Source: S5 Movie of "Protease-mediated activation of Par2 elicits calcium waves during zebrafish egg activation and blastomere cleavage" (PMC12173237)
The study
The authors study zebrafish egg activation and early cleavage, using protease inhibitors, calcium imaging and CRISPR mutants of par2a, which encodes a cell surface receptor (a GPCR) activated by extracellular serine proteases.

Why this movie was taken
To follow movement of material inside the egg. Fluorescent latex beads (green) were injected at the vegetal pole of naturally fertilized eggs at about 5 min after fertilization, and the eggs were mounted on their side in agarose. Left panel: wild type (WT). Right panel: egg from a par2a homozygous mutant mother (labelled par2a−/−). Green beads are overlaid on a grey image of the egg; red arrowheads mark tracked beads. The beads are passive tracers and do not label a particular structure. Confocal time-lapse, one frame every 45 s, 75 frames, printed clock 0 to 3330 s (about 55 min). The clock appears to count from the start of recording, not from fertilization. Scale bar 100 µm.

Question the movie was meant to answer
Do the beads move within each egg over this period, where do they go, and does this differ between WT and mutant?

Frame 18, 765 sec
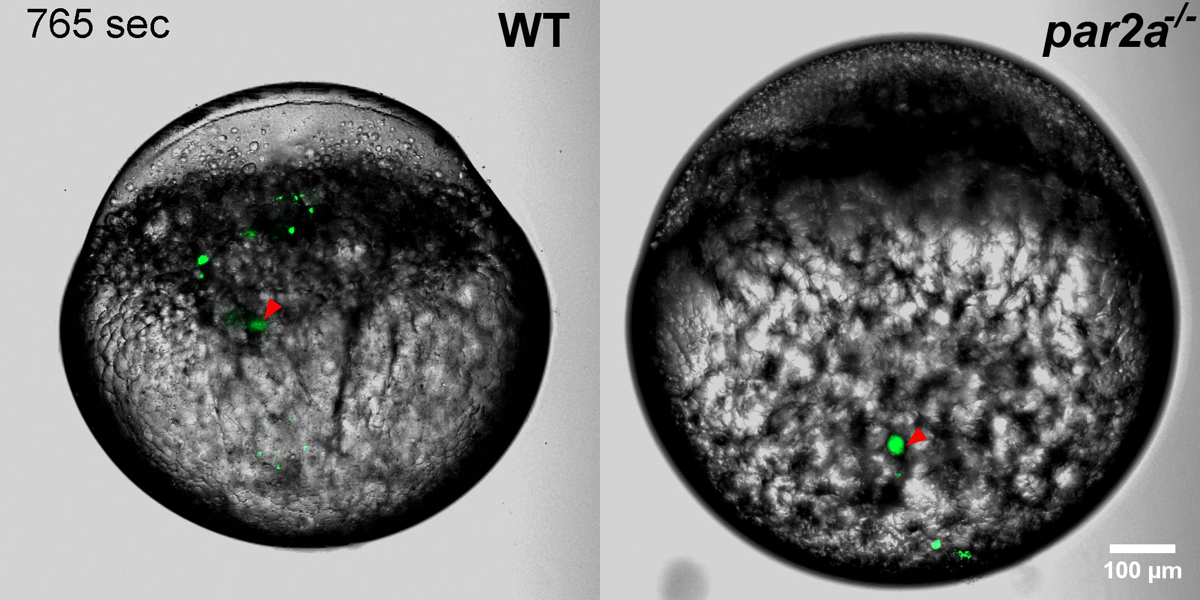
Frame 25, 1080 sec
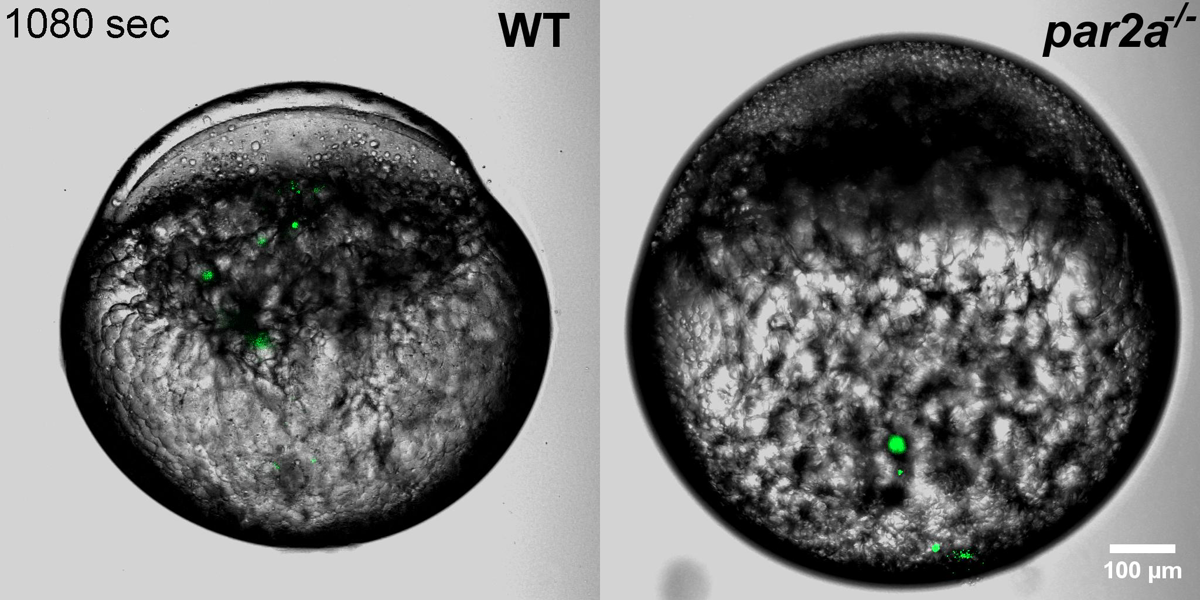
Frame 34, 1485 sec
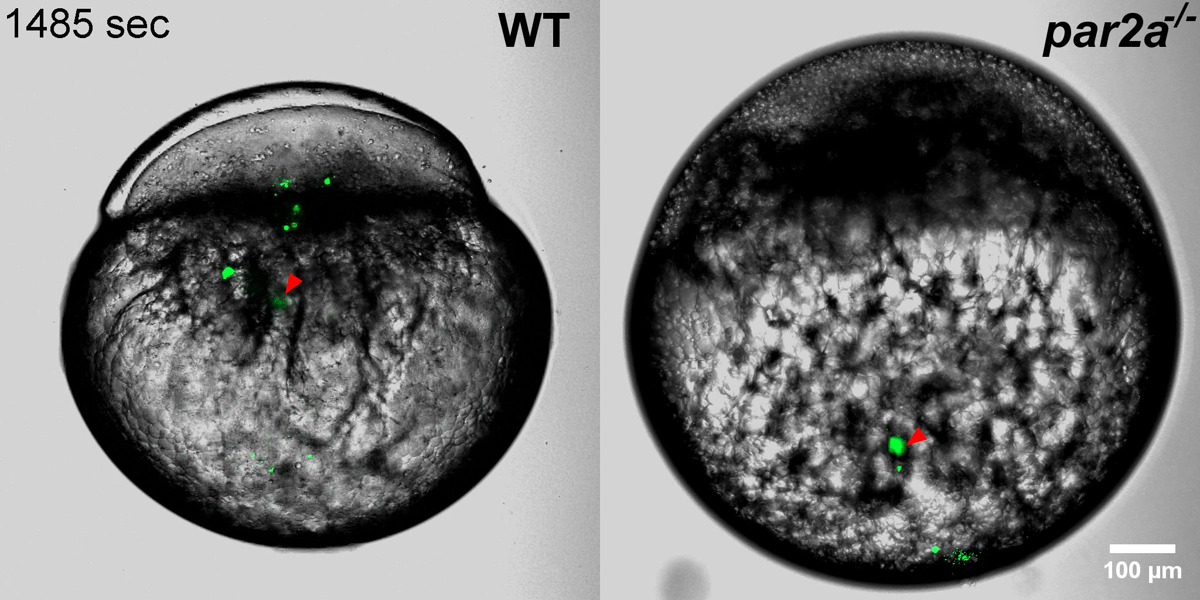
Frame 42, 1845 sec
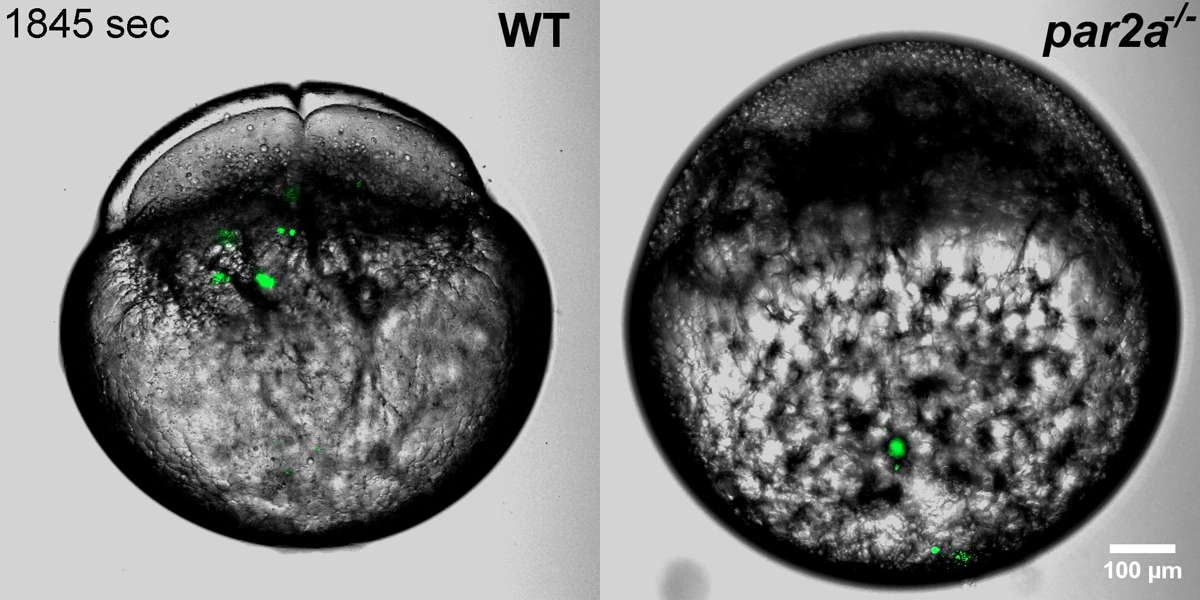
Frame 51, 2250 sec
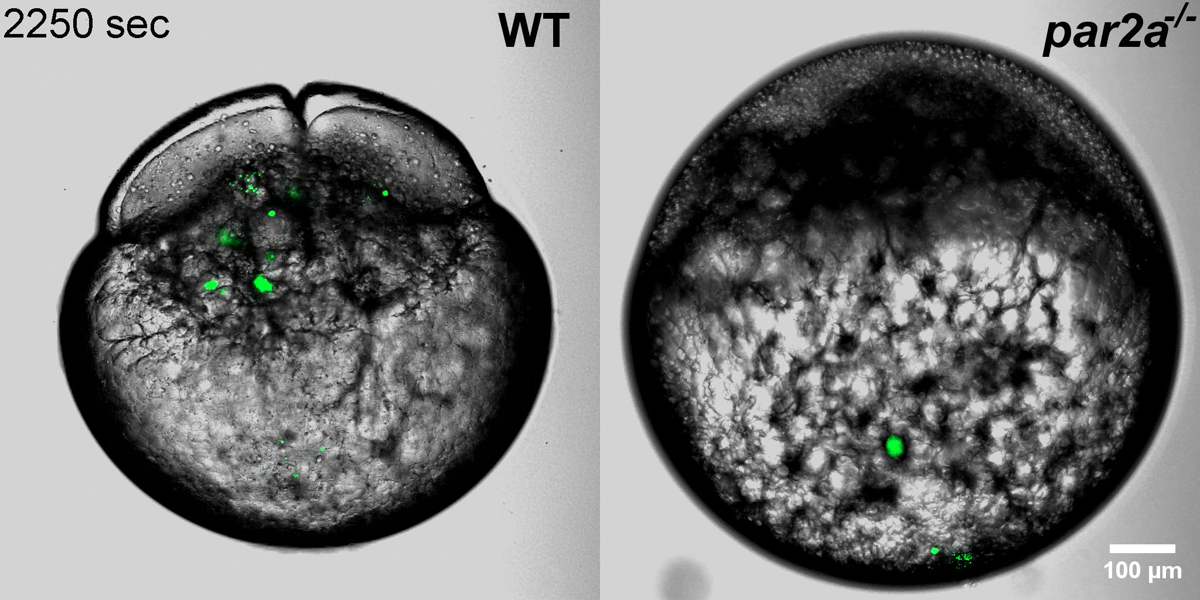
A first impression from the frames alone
The cytoplasm-yolk boundary alternates between a level edge and a diffuse, arched zone, about every 20 min. The boundary is broad and mottled at about 540-1080 s and sharp and level by about 1215-1710 s. It is diffuse and arched at about 1800-2430 s, sharp and level at about 2565-2835 s, and arched again by 3060-3330 s. The notes report single sharpenings as continued segregation, but the sequence looks reversible and repeated. The first diffuse phase comes before any cleavage, so a furrow is not needed for it. Level phases overlap animalward streaming. Inference: the interface may be tensed and relaxed, or its actin assembled and dispersed, by the cell cycle. Cell-cycle-dependent bulk actin flow is known in zebrafish, but the interface shape cycle may be a separate readout.

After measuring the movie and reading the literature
Egg's cytoplasm–yolk border roughens and smooths repeatedly
In the three wild-type zebrafish eggs examined, the border between clear cytoplasm and yolk goes back and forth between smooth and lumpy roughly every 20 to 28 minutes, including in one unfertilized egg that never divides, which suggests, but does not prove, that an internal egg clock drives it.

Limits first. The cause is untested: no actin, microtubule or Cdk1 signal and no cycle-arrested egg is available. Three wild-type eggs could be examined, and strict periodicity is secure in none of them: about two cycles here, sensitive to method in one other egg, marginal in the third.

After fertilization, cytoplasm streams out of the yolk to build the blastodisc. The reader proposed that the boundary alternates between level and diffuse-arched instead of simply sharpening.

The alternation is seen, though not in every feature named. Boundary unevenness runs 23, 7, 23, 6, 14 px through the five windows given, at three search depths, while the mutant panel shows no cycle. Outline and focus do not follow it. But arching is no clean cycle: the upper edge bows up around first cleavage and stays bowed. Gradient sharpness does not cycle, and thickness has one clear rise. 'Smooth versus lumpy' is the accurate wording.

Furrows appear at about 1710 and 2900 s. Animalward flow pulses at 1440 and 2520 s fall in smooth phases, with reversals at 1035 and 2880 s.

S4 Movie supplies the key test. One unfertilized wild-type egg, which never cleaves, alternates smooth and lumpy about three times between 37 and 110 min. Its median trace has a 20 min autocorrelation peak (p = 0.008), but only 5 of 9 assumed centres reach p < 0.05. The severe mutant gives 0 of 3. The fertilized S4 egg alternates by eye and in the measure, but its 27.5 min lag is longer than its cleavage interval and p = 0.07. So alternation appears in 3 of 3 wild-type eggs; cell-cycle timing is likely, not proven. In the one unfertilized egg no furrow was needed, which supports that part of the reader's inference. Tension or actin at the interface remains speculation; pulsed streaming alone may suffice.

The source paper reports streaming as net displacement over an hour (Fig 2E-F; S5 Fig G) and stills. I found no cycle there.

The nearest opened paper, PMC10284390, describes cell-cycle-dependent actin flows forming the blastodisc in maturing oocytes and credits fertilized-egg bulk actin flows, with suggested CyclinB/Cdk1 control, to Shamipour 2019, which I could not open. Cell-cycle stiffening and softening of early cytoplasm is also published. What may be new is the repeated boundary texture change, including in one unfertilized egg. I class it as a new case of a known kind, worth repeating in many unfertilized, activated eggs with actin and Cdk1 reporters.

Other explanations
1. Purely passive consequence of pulsed streaming, no separate interface change: about 45%, a version of the best explanation. For: flow and smoothness associated. Not separable here.
2. Tilt, focus or turning egg: about 10%. Against: stable outline and sharpness in S5, repeats by eye in S4. For: single projections; S4 eggs turn and the measure is centre-sensitive.
3. Furrow ingression as sole cause: about 7%. Against: first lumpy phase precedes the furrow; one unfertilized egg alternates without one. It may explain the lasting arch from about 1700 s.
4. Irregular, not clock-timed, contractions or recovery after activation: about 15%. For: few cycles, and the weak periodicity test in the fertilized S4 egg.
5. Interphase aster stiffening and M-phase softening (PMC12916326): about 20% as contributor. An unfertilized egg lacks the sperm centrosome (established knowledge), so centrosomal asters are an unlikely sole cause.
6. Bead injection injury: under 3%; S4 eggs have no reported injection.

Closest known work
Nearest opened: PMC10284390, oocyte maturation; bulk actin flows toward the animal pole and actin comets on granules form and maintain the blastodisc, dependent on cell-cycle progression, 'similar to fertilized eggs', with CyclinB/Cdk1 suggested as inducer. Same: cell-cycle control of cytoplasm-yolk segregation. Differs: before fertilization, and no repeated smooth-lumpy boundary in the passages read.
Shamipour 2019 Cell, its source for fertilized eggs: not found in PMC, NOT opened; it may already show the cycle.
Fuentes & Fernandez 2010: NOT opened; cited in PMC11302925 (opened) for slow and fast segregation and streamers.
PMC12916326 (opened): cytoplasm stiff in interphase, fluid in M phase, over several cycles; blastodisc bulk and furrow band.
PMC4650301 (opened): lipid droplets alternate active and inactive states weakly coupled to cleavage; notes intermittent streaming. PMC5498032 (opened): periodic droplets at furrows. PMC13640693, PMC12979205 (opened): no such boundary result in passages read.
What is left as possibly new: repeated smooth-lumpy alternation of this boundary, seen also in one unfertilized egg.

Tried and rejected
Sharpness, thickness and upper-edge arch as cycle measures: none cycles cleanly. Phase-correlation velocity: noisy early, replaced by optical flow. Fixed-axis kymographs of the unfertilized egg: suggestive only. First periodicity test used a narrow lag window and one median trace (p = 0.0065); redone with a wider window and each centre, it holds for the median but in only 5 of 9 centres. Severe unfertilized egg, same test: 0 of 3 centres significant, though one peaks at 20 min (r = 0.29, p = 0.10). Mild mutant in S4: too granular to call. Other movies: fluorescence by legend, not opened.

